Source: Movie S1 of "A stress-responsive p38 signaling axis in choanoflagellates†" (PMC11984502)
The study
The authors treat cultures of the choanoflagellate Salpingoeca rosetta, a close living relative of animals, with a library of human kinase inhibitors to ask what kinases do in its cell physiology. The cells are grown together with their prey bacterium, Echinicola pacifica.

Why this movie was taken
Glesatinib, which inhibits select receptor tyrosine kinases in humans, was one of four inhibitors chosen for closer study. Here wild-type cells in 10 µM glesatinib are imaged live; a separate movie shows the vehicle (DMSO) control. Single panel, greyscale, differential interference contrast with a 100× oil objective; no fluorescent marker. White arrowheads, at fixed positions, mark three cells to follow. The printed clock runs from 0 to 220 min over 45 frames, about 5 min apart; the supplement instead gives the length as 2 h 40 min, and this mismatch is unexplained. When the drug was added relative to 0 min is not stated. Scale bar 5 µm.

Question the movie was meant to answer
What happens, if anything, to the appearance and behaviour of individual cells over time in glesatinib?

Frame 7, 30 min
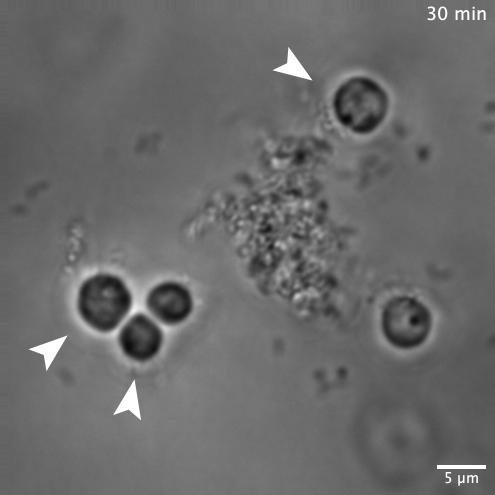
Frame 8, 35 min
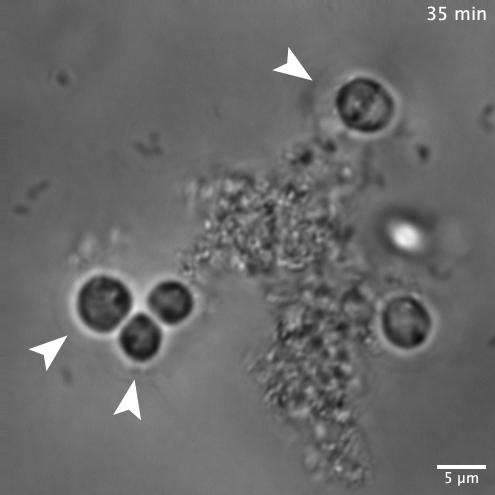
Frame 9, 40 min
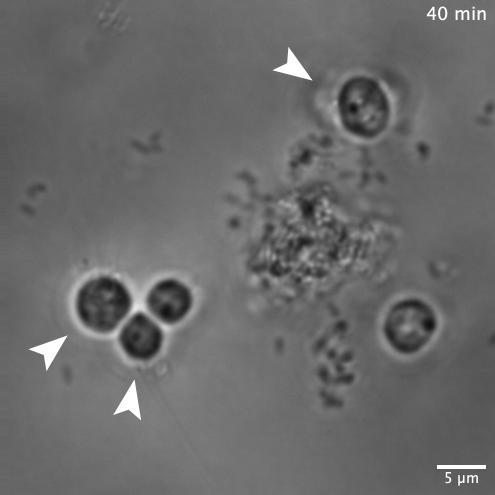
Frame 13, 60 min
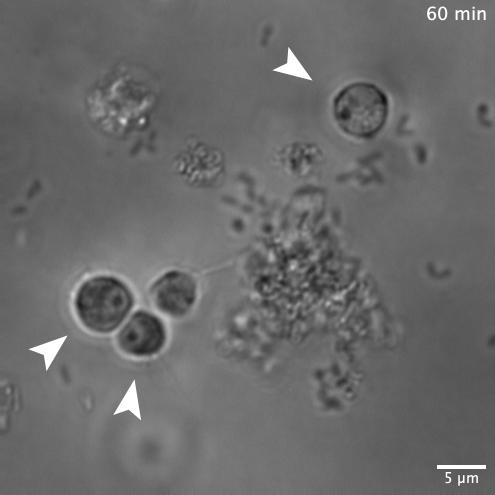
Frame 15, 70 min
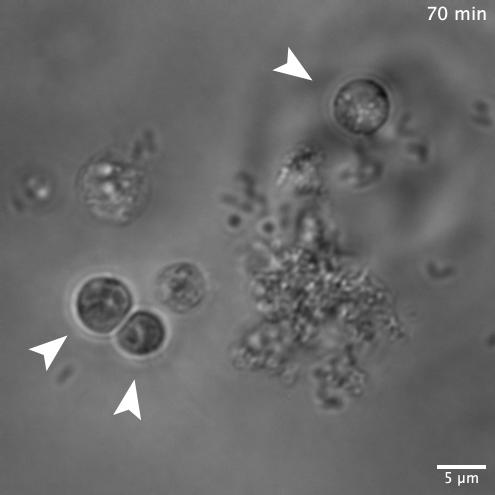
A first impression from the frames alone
Detachment and a fine outward line precede a bulge on the same side, then lysis. Seen: between 55 and 60 min this cell shifts about 1 µm off its neighbours and shows a straight line toward the bacterial mass. At 65 min a clear, organelle-free bulge lies on that same outward side, and at 70 min the cell is a ghost. Inference: the line may be a flagellum or filopodium, so the bulge would mark a weak site at the collar pole. The cell could also have been pulled by material snagged on the line. The order suggests loss of adhesion and a polarised cortical failure before full rupture, in one cell only.

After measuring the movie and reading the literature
Dying choanoflagellate pulls away, bulges outward, then swells
In 1 of 4 dying choanoflagellates followed in one movie under the kinase inhibitor glesatinib, the cell moved off its neighbours with a thread on its outer side, bulged on that side and then became a pale, larger ghost, but it was already paling when it moved, so the proposed order of events is not established.

What cannot be tested comes first. There is one glesatinib movie, one frame every 5 min, and no dye or marker for membrane failure, flagellum or cortex. Cause and mechanism are therefore untested, and every claim below concerns one cell, 1 of 4 followed lysing cells.

The events themselves are real. An unmarked cell of a three-cell group moved 1.08 µm between 55 and 60 min, while its left neighbour moved about 0.2 µm. A straight line at least 3 µm long stood on its outer side in that frame, with contrast several times that at the same place in other frames. At 65 min a pale bulge lay on that side, and by 70 min the cell was a pale round ghost. Two measurements weaken a clean detachment: the bottom neighbour moved about 0.4 µm the same way, and the cell had shifted about 0.6 µm at 20-25 min without dying. The focus also sharpened at 60 min, which may have helped reveal the line.

The proposed order, adhesion loss then polar failure then rupture, is not established. In the frame of the shift the cell had already lost density relative to its neighbours, 0.84 after 1.04-1.23, while the neighbours' own ratio stayed at 0.80-0.97. It then enlarged from about 4.5 to 5.5 µm by circle fit, less by an area measure, and its place was empty by 105 min. This resembles ordinary necrotic swelling and blebbing. The resemblance is not general here: the left and bottom cells stayed dark to their last intact frame and next appeared as collapsed debris, with no swelling or polar bulge captured.

The line is probably a flagellum or apical projection. Both neighbours show outward lines and stayed intact for at least 25 min and 130 min afterwards, and published rosettes bear outward flagella. The bulge near the line root fits a weak pole, but that side is also the free side, so one cell cannot decide. A pull from bacteria is not favoured, since shift and line differ by about 30°, but is not excluded.

Sorafenib cells form an apical neck without lysing in the hour shown. The source paper reports lysis only; the figures and supplement pages viewed carry no images of it. Eight searches found no polarised lysis in choanoflagellates. Fast imaging with a permeability dye and flagellar marker, scoring bulge angle in many solitary and grouped cells, would decide.

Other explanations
1. Weak site at the flagellar/collar pole, where lysis begins: about 13%. For: line root and bulge lie close, 1 cell. Against: 0 of 3 other lysing cells show a polar bulge in their last intact frame, though 5-min sampling could miss it; the line's axis misses the centroid.
2. Free-side bulge: forms where no neighbour presses, regardless of polarity. Cannot be separated from 1 here, and may hold within the best explanation; no separate probability.
3. Pull by bacteria or material snagged on the line: about 12%. For: the line ends in the mass; the bottom neighbour was dragged or relaxed the same way. Against: shift 50° versus line 19°. No tension readout.
4. Live apical extension before death: about 8%. For: sorafenib cells extend a clear neck with the flagellum at its tip; one unmarked glesatinib cell is pear-shaped with a bright tip at 50 min; the body stayed bounded and round until 100 min. Against: density falls first. Fate of the pear-shaped cell unknown, it leaves the field.
5. Drift, focus or splice artefact for the whole sequence: under 5%. Focus did change at 60 min, but the neighbours do not show the same density fall or move.
Remainder: other.

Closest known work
Nearest: PMC11984502 (source, opened): same movie and the lysis outcome. Left as new: position, size and density time course of one unmarked lysing cell; no new mechanism.
PMC3513597 (opened, passages): swelling, translucence, blebbing, rupture in necrosis; animal cells, not polarised.
PMC7895527 (opened, passages): S. rosetta blebs under confinement; same species, living reversible cells, no lysis.
PMC4012994 (opened, passages): outward flagella in rosettes; no death.
PMC6803389 (opened, passages): contacts between colony cells; no drug or death.
PMC6494935 (search abstract only): glesatinib in resistant cancer cells.
Eight searches found no report of polarised lysis in choanoflagellates.

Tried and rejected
Drift: rejected, neighbours move 1.6 and 3.7 px versus 10.4 px.
Focus as cause of paling: neighbours' mutual ratio stable at 0.80-0.97; a focus change is nevertheless present.
Adhesion loss as a general precursor: not supported; the left cell lysed in contact with the bottom one, and the bottom cell lysed beside the left cell's debris, without prior separation. DMSO cells re-orient strongly and live on, but without clear contact loss, so whether survivors ever detach remains untested.
Line as warning of lysis: 2 of 2 neighbours show lines and stay intact.
Unusable measurements: DMSO segmentation merged cells and bacteria; circle fits to the top cell unstable; random-line null and line scores near arrowheads contaminated; fixed-position density of the top cell.

